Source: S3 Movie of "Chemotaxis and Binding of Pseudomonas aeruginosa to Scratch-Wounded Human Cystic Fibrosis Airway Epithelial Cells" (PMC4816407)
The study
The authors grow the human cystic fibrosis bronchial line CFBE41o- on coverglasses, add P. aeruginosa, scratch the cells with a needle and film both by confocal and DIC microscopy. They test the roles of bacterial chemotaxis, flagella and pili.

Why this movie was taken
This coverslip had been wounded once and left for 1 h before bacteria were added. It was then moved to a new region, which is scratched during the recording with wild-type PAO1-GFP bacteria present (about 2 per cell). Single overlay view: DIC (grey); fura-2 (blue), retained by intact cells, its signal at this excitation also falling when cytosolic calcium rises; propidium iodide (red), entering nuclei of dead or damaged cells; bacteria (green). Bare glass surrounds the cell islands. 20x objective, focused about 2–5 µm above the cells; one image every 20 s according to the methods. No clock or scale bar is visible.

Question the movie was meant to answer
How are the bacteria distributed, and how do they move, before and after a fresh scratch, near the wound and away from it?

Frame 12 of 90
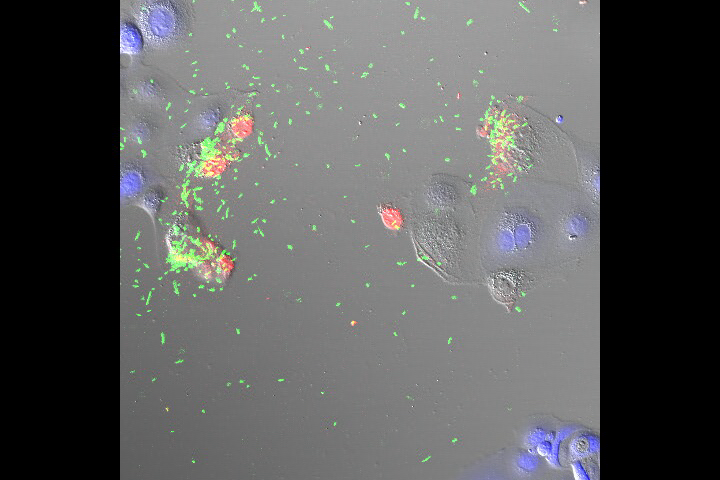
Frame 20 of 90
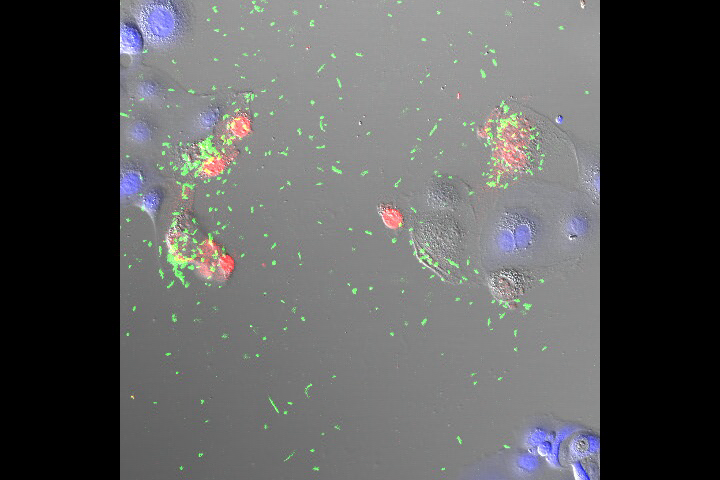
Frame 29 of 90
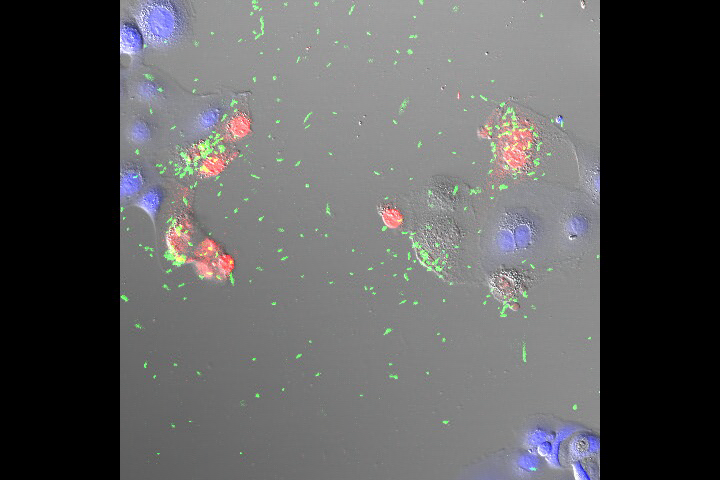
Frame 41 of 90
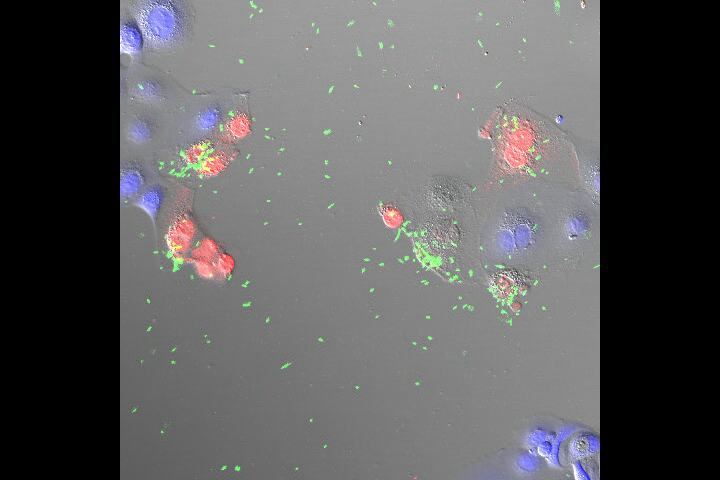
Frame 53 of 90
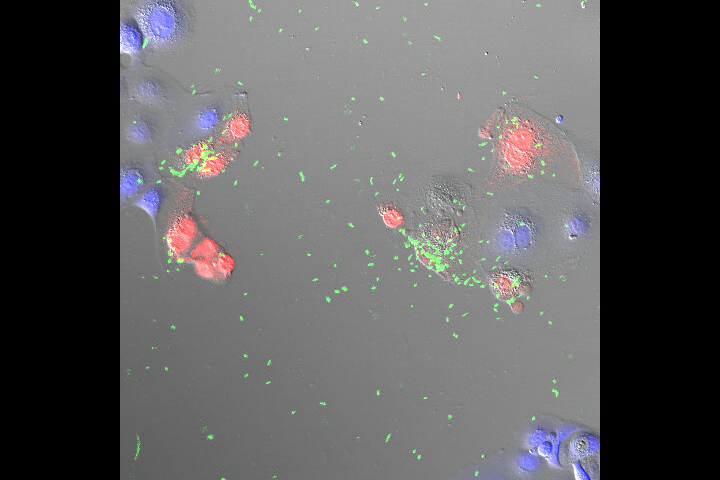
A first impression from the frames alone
Bacteria crowd two injured cells minutes before their nuclei admit propidium iodide. Seen: both cells lost fura-2 at the scratch but excluded propidium iodide. The left granular cell carried a dense PAO1 patch by about frames 11-12 and first faint nuclear stain near frame 20. The large dim cell's fold collected bacteria from about frame 13, with stain becoming clear only around frames 41-53. Inference: PAO1 may sense small metabolites leaking through lesions that pass fura-2 while bulk propidium staining is not yet visible, so nuclear staining is a late marker of attraction. Alternatives are exposed adhesive surface, attractant from neighbouring ruptured cells, or bacteria themselves hastening the failure.

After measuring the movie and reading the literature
Bacteria reach some leaking cells before propidium stains nuclei
In one scratch-wound movie, Pseudomonas gathered on four of five late-staining injured airway cells before a death dye reached the nucleus, by about a minute in most and 5-10 minutes in one; whether the cells were leaking small molecules at that time was not measured.

The cause of this pattern could not be tested: no small-leak tracer, raw propidium channel or bacteria-free wound is available. What can be tested is the order of events in single cells.

When the sheet is scratched at frame 6, some edge cells stain with propidium at once, and others lose their fura-2 signal but stain later. Five such late cells could be followed. Bacteria came before nuclear stain in four of five; in the bottom-right cell the stain came first.

The first reader's two cells both follow the described order. On the large dim cell, bacteria gather at the folded margin from frame 9 and are steady by 14, while the nucleus crosses detection between frames 28 and 45 depending on the threshold, a lead of 5-10 minutes. The lead belongs to the fold: around the nucleus itself bacteria arrive no earlier than the stain. The fold also flashed faintly red before any bacteria, so propidium may have entered there briefly. On the left granular cell the lead is only about 1.5-3 minutes at low thresholds, and it touches two stained nuclei, so its attractant could be theirs.

Crowding is local in this movie: 3 of 300 random points reach the same density. In S1, bacteria preceded stain at 13 of 13 objects, but 105 of 300 random points also filled, so this repeats the order without tying bacteria to particular cells. Long-stained cells attract no crowd in S2. Chemotaxis mutants do not crowd in S8, where 6 of 24 objects still stain late, so crowding is not needed for late staining. Few mutants were visible there, which weakens the test.

A small round cell lost its fura signal, stayed essentially unstained and late on had swimming bacteria around it. It also sat for about 50 frames with few bacteria, so fura loss alone does not predict attraction, and a stained neighbour may be the source.

The authors' explanation, amino acids leaking from dying cells, fits and rests on their receptor mutant and tryptone results. That the lesions pass amino acids but not propidium is inference; slow dye build-up is a serious rival for the short leads.

The source paper already says bacteria seek dying, not dead, cells, and Figs 1 and 2 plot bacteria peaking or levelling while propidium climbs; the text calls the time courses similar. What is left is a per-cell ordering, four of five cells in one movie, with one lead clearly long: a modest refinement.

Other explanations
Rivals can act together, so chances need not sum to one.
1. PI detection delay (about 50% as a contributor): PI enters as bacteria arrive but nuclear signal builds slowly. For: short leads in 3 of 4 cells; threshold shifts the dim cell's onset from frame 28 to 55; early red at the fold. Against: dim nucleus flat for about 20 frames.
2. Attractant from ruptured neighbours (about 25%): plausible for the left granular cell (touches two stained nuclei), for S1, and for the small round cell (stained blebs beside it). Against for the dim cell: crowd centres on its fold, not on the stained round cell.
3. Exposed adhesive surface (about 15% as main cause; likely for retention): overlap between frames is 0.4-0.7 on the granular cell and fold. Against arrival: che mutants in S8 do not crowd, S2 surfaces do not crowd. S8 is a weaker test than it looks: visible green before the wound is 31 px per frame against 342 in S3, with another stain.
4. Bacteria hasten failure (about 10%): in S8, 6 of 24 PI objects start at 10 frames or later without any detected crowd, so crowding is not needed; a speeding effect is untested.
5. Artefact of overlay or drift (under 5%): drift <0.7 px, bacteria masked, early-stained nuclei as positive control, same order with R-G.

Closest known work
PMC4816407 (opened; source, nearest): same phenomenon, controls and proposed leaked-amino-acid mechanism. Left as new: per-cell order and lead, 4 of 5 cells in one movie, and one late-peaking cell.
PMC5158079 (opened, passages): P. aeruginosa adheres to apoptotic and necrotic cells, including pre-killed ones; no order of arrival against dye entry in the passages read.
PMC4102597 (opened, passages): H. pylori gathers within minutes at laser-damaged gastric epithelium, needing motility and chemotaxis; no dye order per cell in the passages read.
PMC3406100 (abstract opening only): Salmonella target choice by near-surface swimming without chemotaxis.
Source's ref 26 (swarming to killed macrophages) was not found, so an earlier report of the order cannot be excluded.

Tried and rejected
Drift as cause: rejected. Green hiding red: masked. Automatic onset for the small round cell (frame 23) rejected as a baseline shift from fading blue; R-G stays at or below 0 on its medians, with a single +3 crossing at frame 86. 'All late-staining cells have bacteria first': rejected, bottom-right cell reversed. S1's 13 of 13 as strong replication: rejected after the random-point test. S8 as a clean adhesion control: downgraded, few bacteria visible. 'Bacteria move from cell to cell': dropped, no tracks possible at 20 s. The intact-looking binucleate cell gains green late (159 px within 30 px, frame 58) without PI, probably overlap with neighbours' crowds. S10/S11 not opened: BCECF, no PI listed. Green is area, saturating in clumps; S8 red baselines are offset, onsets approximate.

